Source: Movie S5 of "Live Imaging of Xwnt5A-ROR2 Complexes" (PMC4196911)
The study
The authors made a green fluorescent version of the Xenopus non-canonical Wnt ligand Wnt5A (Xwnt5A-EGFP) and use it in cultured cells and embryo tissue to study where the ligand and its co-receptor ROR2 are and how they behave.

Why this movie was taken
It is the co-expression condition; other movies show Xwnt5A-EGFP or ROR2-mCherry without the other tagged protein. mRNAs for Xwnt5A-EGFP (150 pg) and ROR2-mCherry (40 pg) were injected into the two dorsal blastomeres of eight-cell Xenopus embryos. Dorsal marginal zones were explanted at stage 10.25 and filmed live by spinning disc microscopy at stage 10.5 (onset of gastrulation), at room temperature. Single merged panel: green is Xwnt5A-EGFP, red is ROR2-mCherry; yellow means both signals in the same pixels. There is no separate membrane marker. Ten frames; the printed clock runs from 0 to 3 min 30.9 s, about 23 s per frame on average, whereas the caption says every 20 s for 2 min. Optical sections were 0.5 µm apart. Scale bar length is not stated.

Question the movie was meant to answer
When both are expressed together, where are the ligand and the co-receptor in the explant cells, and does their distribution change over a few minutes?

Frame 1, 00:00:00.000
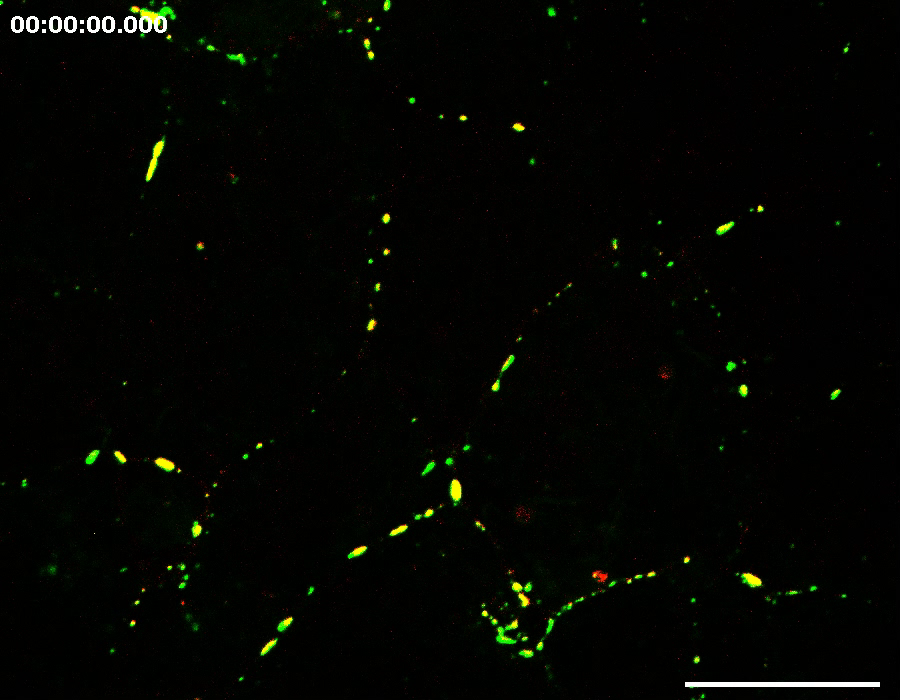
The dorsal marginal zone is the tissue that will soon drive gastrulation: its mesodermal cells crawl inward, then intercalate and lengthen the body axis. In other work, Wnt5A, a secreted lipid-modified ligand, acts through Frizzled receptors and the receptor tyrosine kinase-like co-receptor ROR2 to control polarity, actin and adhesion rather than β-catenin. Here the cells make both tagged proteins from injected mRNA, so the film asks where ligand and co-receptor meet and how stable those sites are.

At the start, Xwnt5A-EGFP is concentrated in discrete puncta and elongated patches, and most of the larger ones also carry ROR2-mCherry. These clusters line up in beaded arcs around large dark cell bodies, which suggests they sit along cell–cell contacts, though without a membrane marker the borders are inferred. Ligand and co-receptor therefore probably gather in patches at the contacts rather than coating them evenly; a dim uniform pool could fall below the display range. The match is incomplete: many small puncta show ligand alone, and one irregular body just inside a border is mostly ROR2, perhaps a vesicle. Shared pixels show proximity, not binding, and one frame cannot separate surface clusters from endosomes beneath the membrane.

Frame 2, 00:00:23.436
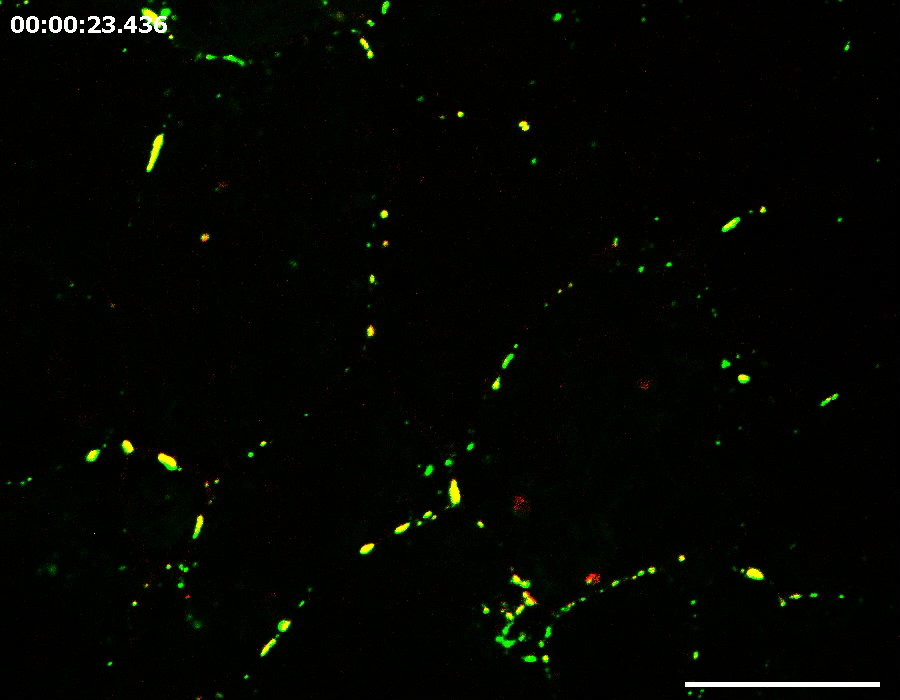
Ligand and co-receptor stay together at the inferred contacts: nearly every large Xwnt5A-EGFP/ROR2-mCherry patch can be found again after 23 s, still on the same arc and still carrying both proteins. This persistence suggests assemblies that outlast rapid exchange of single clusters, though it does not show whether molecules inside them turn over. The patches shift and change shape slightly, and a two-lobed one now looks continuous, which could be coalescence, membrane bending or a small focus change. Small puncta are less constant, especially in the crowded cluster where several borders seem to meet.

Inside the large central cell, two faint, mostly ROR2 bodies are also recognisable, and one has moved farther than most border patches. They are probably intracellular carriers such as endosomes or secretory compartments, but out-of-focus material or autofluorescent yolk is possible. The brighter ROR2-rich body remains beside its border, with no visible delivery or uptake.

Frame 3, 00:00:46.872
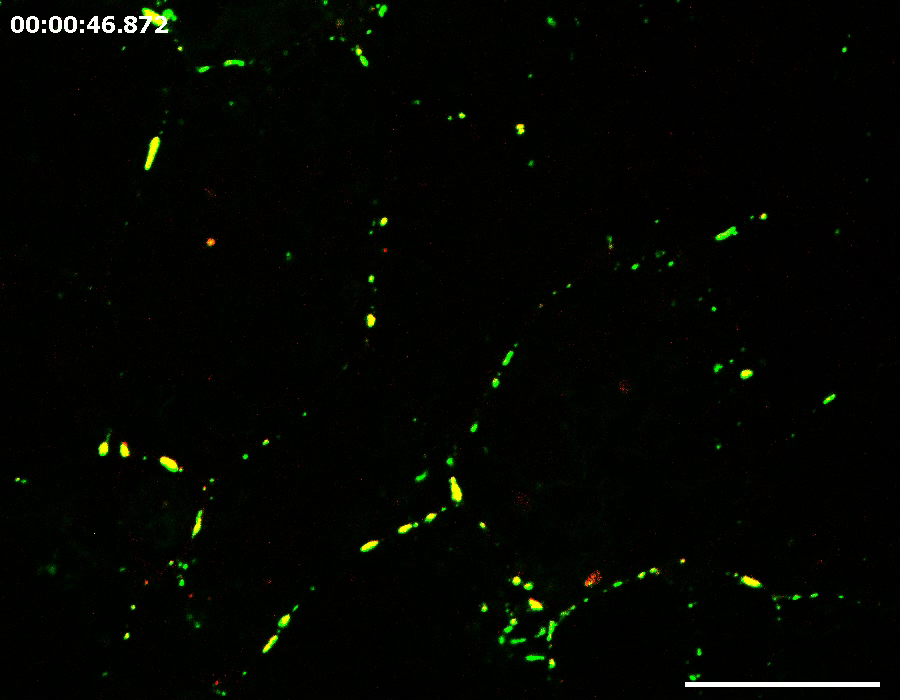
The larger Xwnt5A-EGFP/ROR2-mCherry assemblies persist for a third time point, but they are not fixed in place along the contacts. Two co-labelled patches on one inferred border have moved closer together without merging, while a third patch beside them barely shifted. That uneven motion is hard to explain by whole-explant drift, and probably reflects clusters sliding in the membrane or local shortening of the contact. One patch farther up the far side of the large cell keeps its ligand but loses about half of its ROR2 signal, so the two proteins need not stay in step; receptor leaving, bleaching or a slight shift of the section could each do this.

The crowded place where several borders seem to meet also changes. A nearly continuous chain of puncta there has opened into separate bodies, several still carrying both proteins. The apposed membranes may be remodelling as the cells shift, although a small focus change could also break up the chain.

Inside the large cell, one faint ROR2 body has moved by more than its own width, while the other has dimmed almost in place, perhaps leaving focus. The brighter ROR2-rich body stays by its border with a small ligand-positive spot at its edge, so it is not purely ROR2; whether that spot is inside it is unresolved.

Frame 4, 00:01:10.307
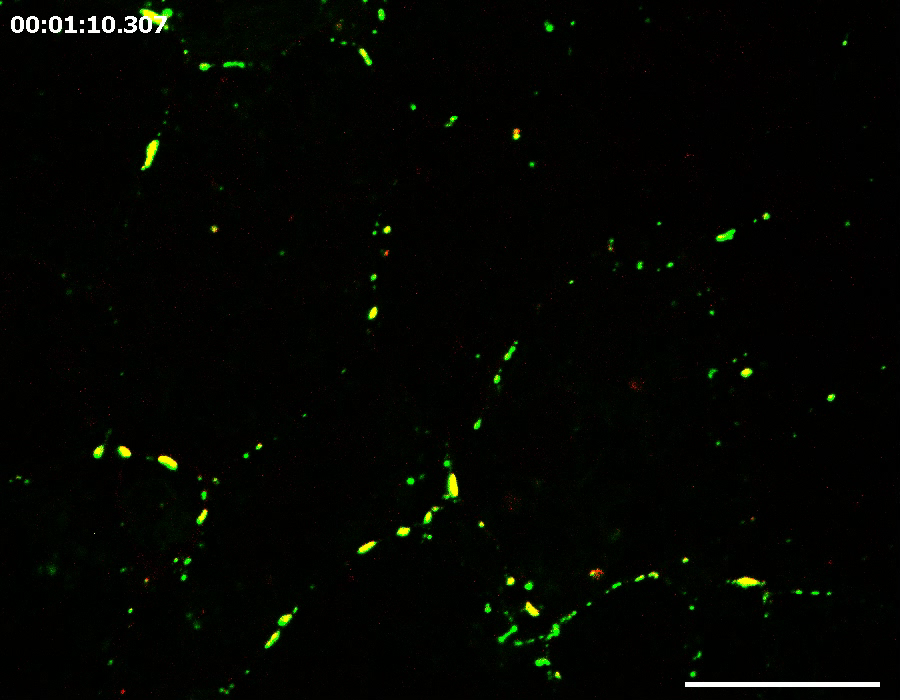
The large Xwnt5A-EGFP/ROR2-mCherry assemblies persist again, but their small rearrangements now look partly reversible. The two co-labelled patches that had drawn together have separated slightly, so the earlier approach was probably back-and-forth jostling rather than steady shortening of the contact. At the crowded meeting of borders, the opened upper chain stays in separate co-labelled bodies, while lower down puncta that are mostly ligand alone form a new beaded line toward the neighbouring border. The cluster is therefore still rearranging rather than returning to its first shape. Membrane flexing or small focus shifts could explain both.

The smaller bodies away from the borders move more. Beside the three-way contact, an elongated ligand-only body is replaced by a rounder one farther from the large co-labelled patch, perhaps a ligand-bearing vesicle or protrusion, though its identity across the gap is uncertain. The two faint ROR2 bodies in the large cell shift in opposite directions, so drift alone cannot account for both. The brighter ROR2-rich body keeps its ligand-positive spot, suggesting a lasting association, but no uptake is seen.

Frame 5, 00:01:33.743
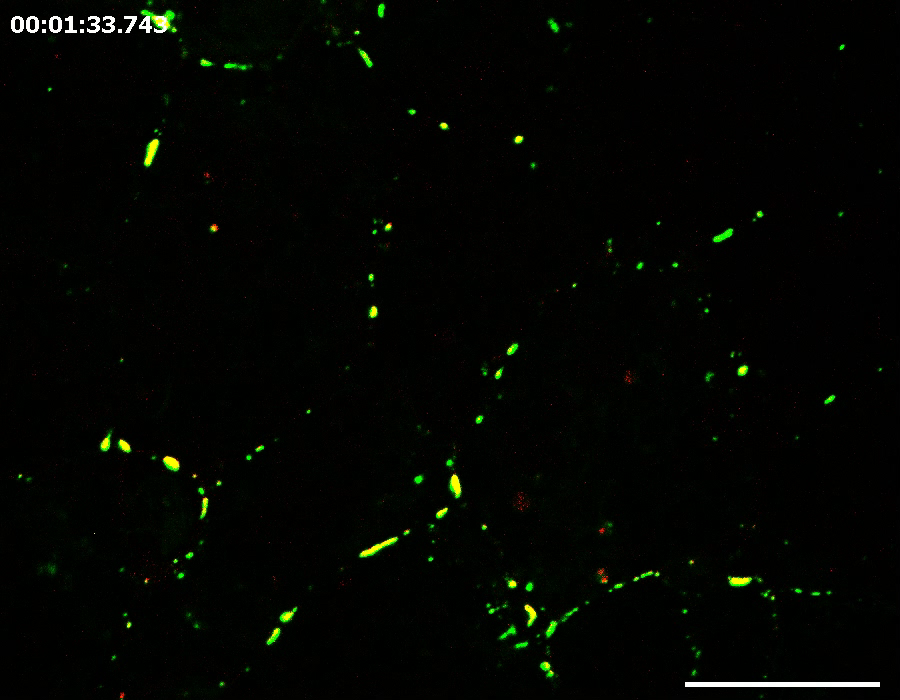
Neighbouring Xwnt5A-EGFP/ROR2-mCherry assemblies on one contact now appear to join. Below the three-way contact, two separate co-labelled patches have given way to one long, unbroken patch that covers most of their former span and carries both proteins along its length. The next patch up the border moved the other way, toward the junction, so drift is not the cause. Probably the clusters slid together and coalesced in the membrane, but a flattening contact could also bring a continuous strip into focus. The next frames must show whether it lasts.

Elsewhere the large assemblies persist. The pair that had separated has drawn closer again, supporting jostling. The round ligand-only body beside the three-way contact has shifted back toward it, still without visible ROR2.

The faint ROR2 bodies keep wandering in the large cell. The brighter ROR2-rich body by the border now looks two-lobed, with ligand on one lobe, so its association with ligand lasts through the change of shape. Deeper in the cell, where only a dim ligand haze was visible before, a small mixed body is now distinct: a ROR2 spot lies beside a ligand spot without overlapping it, perhaps two compartments coming into focus.

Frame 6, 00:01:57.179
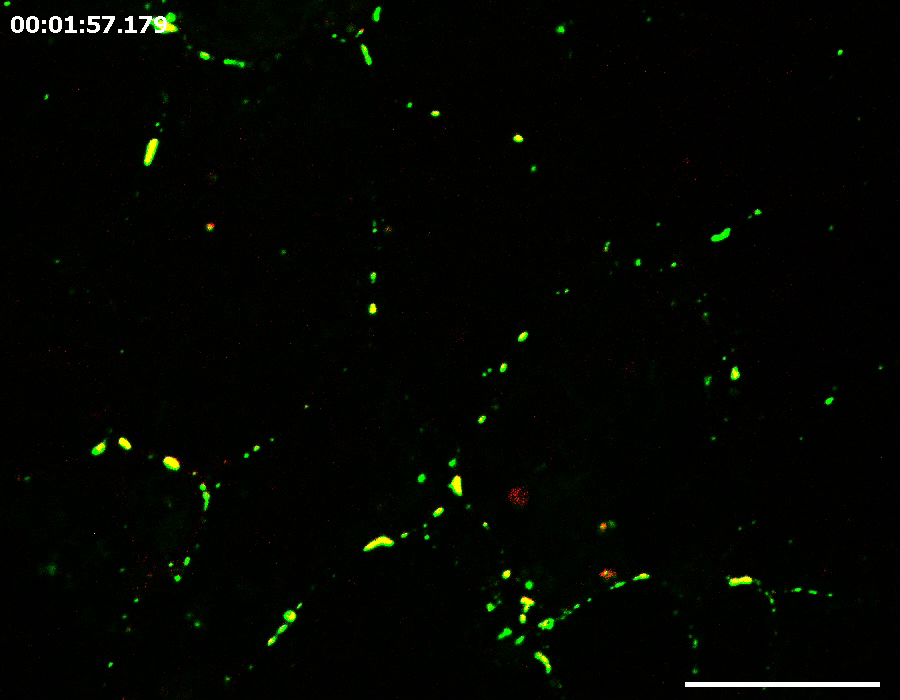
The joined Xwnt5A-EGFP/ROR2-mCherry assembly below the three-way contact has lasted another 23 s. It is now shorter, thicker and bent but still unbroken and co-labelled, so coalescence looks more likely than a momentary alignment. Its compaction suggests a deformable patch following a flexing membrane, or pulling itself together, though tilt could also shorten it.

Other assemblies go the opposite way. Farther along that border, one elongated patch has become a short chain of smaller beads, while its neighbour has rounded up, with ROR2 filling only part of the ligand-positive area. In the crowded cluster, a curved co-labelled patch now appears as a T-shaped body and a separate spot. Patches therefore probably both join and divide, although focus shifts could mimic division.

In the large cell, one faint ROR2 body brightens almost in place and the other is no longer distinct, as expected from movement in depth. The ROR2-rich body beside the border is compact again and still partly ligand-positive. In the small mixed body, ROR2 now overlaps one of two ligand lobes instead of lying apart from them, so its parts rearrange within one frame interval.

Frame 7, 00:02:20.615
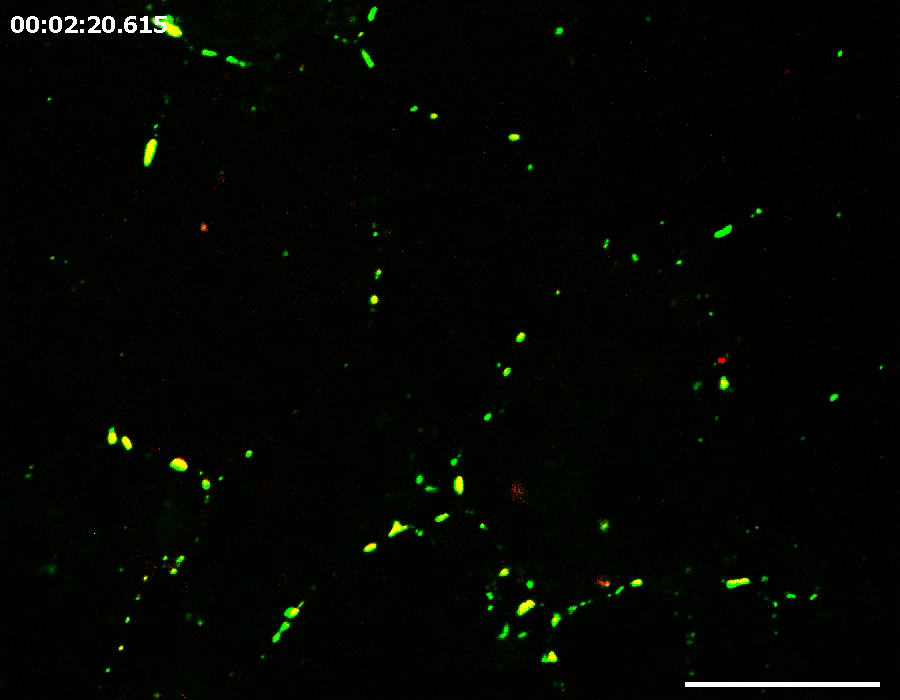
The long Xwnt5A-EGFP/ROR2-mCherry assembly below the three-way contact has come apart into an oval patch and a three-cornered one with a thin tail toward the junction. Both pieces keep ligand and co-receptor. This weakens my earlier reading of stable coalescence: the two patches probably touched or joined only briefly, then were pulled apart by membrane movement, although tilt could also hide a bridge.

In the crowded cluster the T-shaped body and its neighbour now form one co-labelled body, so separation there was also temporary. At another junction, an elongated ligand-rich body has been replaced by a compact spot with some ROR2. Most large patches still carry both proteins as they change shape, but the patch farther up the far side of the large cell is now almost ligand alone.

That cell's far border begins to shift inward and its lower border slightly outward, the first hint of a change in cell shape. A compact ROR2-only spot appears beside a co-labelled patch on the far border. It could be a receptor-carrying vesicle coming into focus, but its source is unseen. The small mixed body inside that cell now shows mainly ligand, perhaps because its ROR2 part left focus.

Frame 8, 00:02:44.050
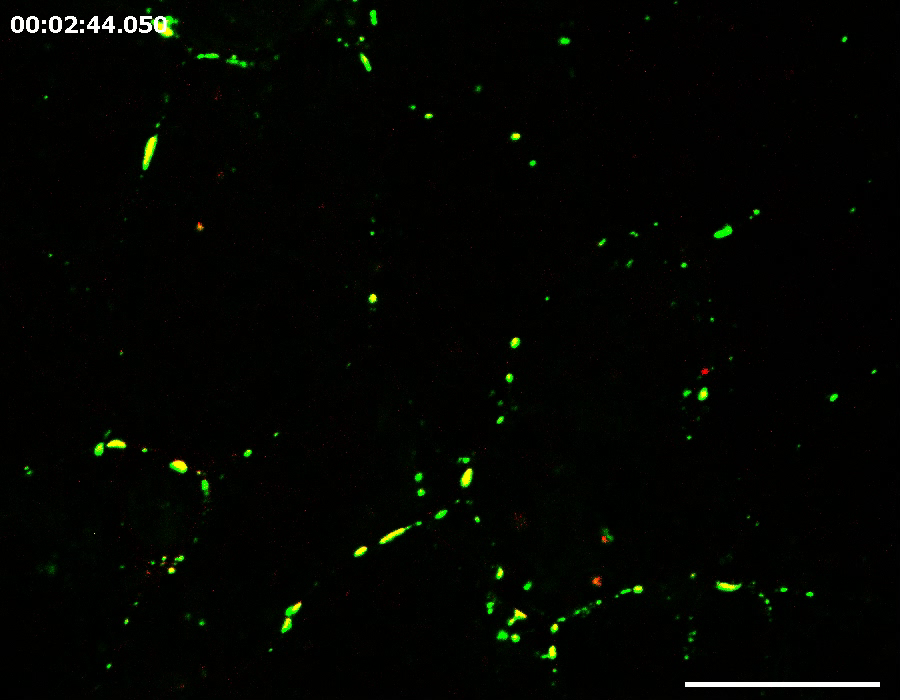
The large cell begins to narrow across its middle. Clusters on its far border and the Xwnt5A-EGFP/ROR2-mCherry assembly at the three-way contact both move toward its interior, the far side by more, and their separation falls by about an eighth, while the lower border shifts a little farther outward. The large ligand-rich patch farther up the far side hardly moves, so this is local. The ROR2-only spot keeps its spacing from its co-labelled neighbour, so it is probably held at or just under that contact. That makes my earlier idea of a vesicle merely coming into focus less likely.

Below the three-way contact, the split assembly stays split. The three-cornered piece is now a spindle stretched along the border, as if the membrane were pulling it out, and both pieces remain co-labelled. In the crowded cluster, the rounded co-labelled body is angular and tailed again, another reversible change of shape.

Inside the large cell, the mixed body regains ROR2, now beside its ligand rather than over it. Two touching compartments would explain this, but so would movement between the two colour exposures.

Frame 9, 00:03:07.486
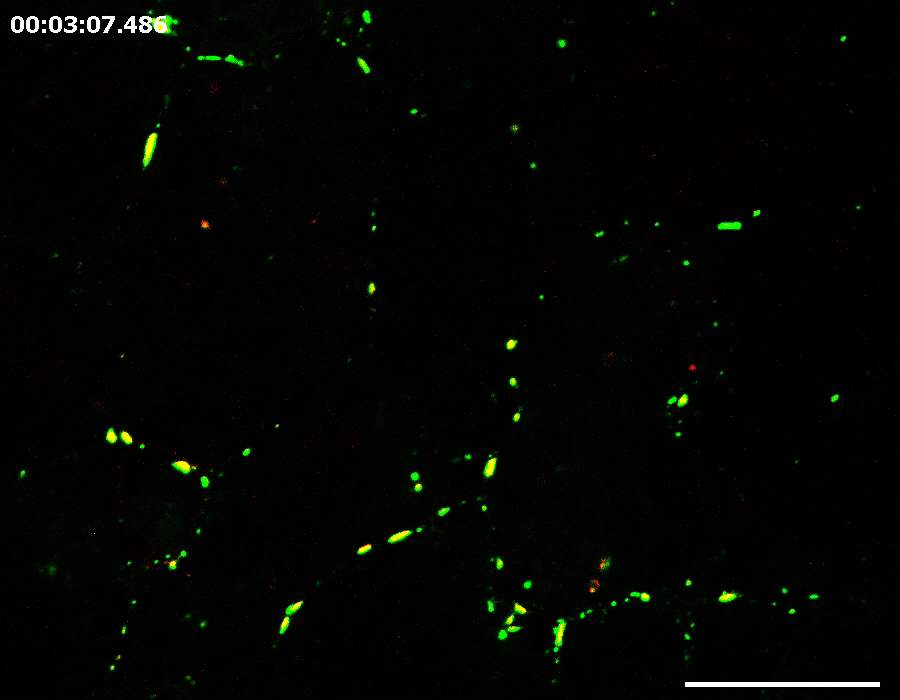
The large cell keeps narrowing across its middle, by about another fifth. The big Xwnt5A-EGFP/ROR2-mCherry assembly at the three-way contact and the clusters on the far border both move toward its interior, while its lower border shifts farther outward. Drift cannot give opposed motions; probably the contacts are moving as the cell changes shape, although sloping borders and a focus change could contribute. Neighbouring clusters on the same arc move together, as expected if the contact carries them, but the contact is inferred from those clusters. The three-way assembly also draws away from the nearest cluster on the adjoining border, which stays in place, so that membrane is stretching or the assembly is sliding off the junction. Both moving patches keep some ROR2.

The ROR2-only spot lags behind its co-labelled neighbour and their gap widens by half, which weakens my suggestion that it is held at the contact.

In the crowded cluster, the tailed body breaks up, while two nearby co-labelled bodies give way to one elongated patch, so joining and separation still run side by side. The split pair below the three-way contact stays split.

Inside the large cell, the mixed body moves toward the ROR2-rich one without visible fusion. Its ROR2 and ligand remain mostly side by side, which favours adjoining compartments.

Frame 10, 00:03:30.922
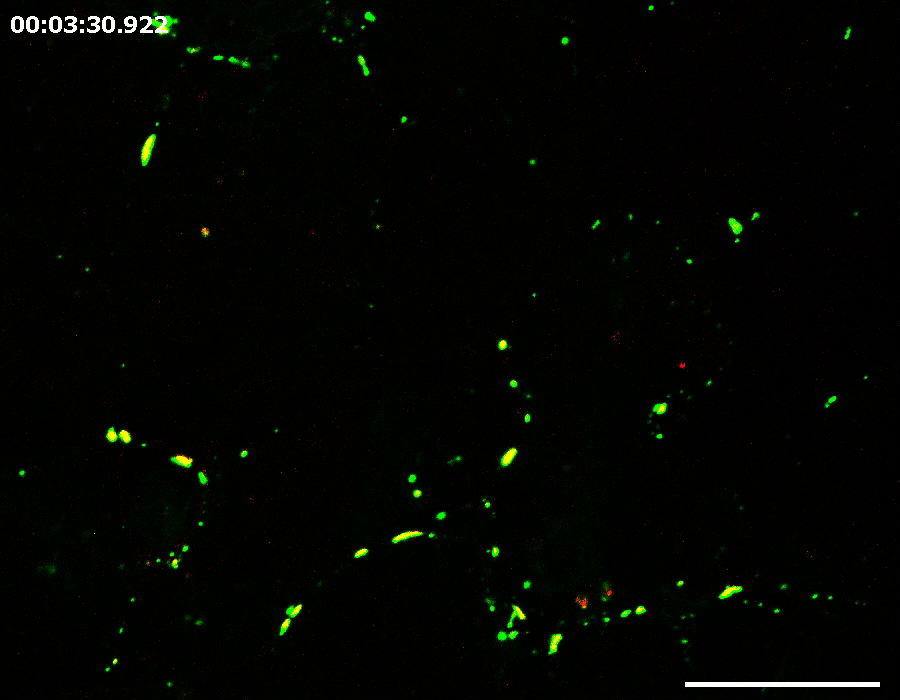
The large cell keeps narrowing across its middle. The Xwnt5A-EGFP/ROR2-mCherry assembly at the three-way contact and the clusters opposite it approach each other by about a fifth of their separation, while part of the lower border bows outward. The assembly again draws away from the stationary cluster on the adjoining border. Most clusters in neighbouring cells barely shift, so this is local. Both intracellular ROR2-containing bodies move toward the bulging border without visible fusion, perhaps carried by displaced cytoplasm. Actomyosin contraction is a plausible driver, but a change of section plane remains possible.

The moving assemblies keep both proteins. Opposite the three-way contact, a ligand-only body now abuts its co-labelled neighbour, while the ROR2-only spot lags again, further weakening the idea that it is tethered there. The nearly ligand-only patch farther up that side turns and regains some ROR2, so its earlier loss was not only bleaching. In the crowded cluster, a tailed co-labelled body re-forms.

Two co-labelled patches elsewhere disappear, one of them already faint, by dispersal or loss of focus. Overall, most large assemblies persist for 3.5 minutes while moving and reshaping. ROR2 within the ligand clusters has dimmed by about two fifths since the start, probably largely by bleaching. Binding and signalling remain untested here.

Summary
Dorsal marginal zone cells make Xwnt5A-EGFP and ROR2-mCherry from injected mRNA. In other work, Wnt5A acts through Frizzled and ROR2 to control polarity, actin and adhesion. Here ligand and co-receptor gather in shared patches along inferred cell–cell contacts, while many small puncta carry ligand alone and a few bodies inside the large central cell are mostly ROR2 (0:00). Most large patches last minutes, but they slide, stretch and change shape. Below the three-way contact, two patches appear to join at 1:34, stay joined at 1:57 and are separate by 2:21. In the crowded cluster, bodies also join and divide repeatedly. ROR2 within the ligand clusters dims by about two fifths over the movie while ligand brightness, near the display ceiling, hardly changes; red labels fade similarly in some companion movies, so bleaching probably explains much of this.

Late in the movie the large central cell narrows. Between 1:57 and 3:31, the assembly at the three-way contact and the clusters on the opposite border draw together by nearly half their separation, while the lower border bows outward. Neighbouring clusters move together, so they probably ride on moving contacts, although the three-way assembly also draws away from the adjoining border and a changing section plane could contribute.

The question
The movie answers this partly. Ligand and co-receptor share most large patches on inferred contacts in all ten frames. Sharing is incomplete: ligand-only puncta are common and ROR2-only spots are few (one is clear from 2:21 to 3:31). One large patch on the far side of the central cell keeps its ligand but loses nearly all its ROR2 signal by 2:44, then regains some at 3:31. The overall arrangement holds for 3.5 minutes, while individual patches join, split and move, most clearly at 0:47, 1:57, 2:44 and 3:31. One border loses its large shared patches by the end, through dispersal or loss of focus. Without a membrane marker, surface clusters cannot be separated from vesicles just beneath. Shared pixels do not show binding, and this movie alone cannot tell whether either protein places the other. Companion movies at the same stage help: ligand forms clusters on marked membranes without tagged ROR2, while ROR2 without tagged ligand outlines the membranes mostly smoothly. That fits ligand gathering ROR2 into its clusters, and other work describes ROR2 as recruited to clusters by Xwnt5A [PMC4932719].

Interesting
1. Patches join and separate reversibly (1:34–2:21). They may be deformable membrane assemblies, or patches pulled by a flexing contact. I am moderately sure of the shape changes but unsure of the mechanism. Fast z-stacks with a membrane marker would exclude tilt, and FRAP would test molecular exchange, including whether ROR2 can leave a patch that keeps its ligand.

2. The large cell narrows while its shared clusters travel inward (1:57–3:31). Contraction or intercalation could move the contacts. I am fairly sure of the local motion, less so of true narrowing. Volume imaging with membrane and myosin markers, with and without ROCK inhibition, would test this; a ROR2 knockdown would test any link to signalling.

3. ROR2-bearing bodies inside the cell sometimes carry ligand at their side (1:34, 2:44, 3:07). They may be adjoining endocytic or secretory compartments; in other work Wnt5a-bound ROR2 complexes are internalised through caveolin and clathrin routes [PMC6821757]. I am unsure, because movement between exposures, out-of-focus material and yolk autofluorescence remain possible. Rab5, Rab7 and Golgi markers, endocytosis block and uninjected controls would help identify them.

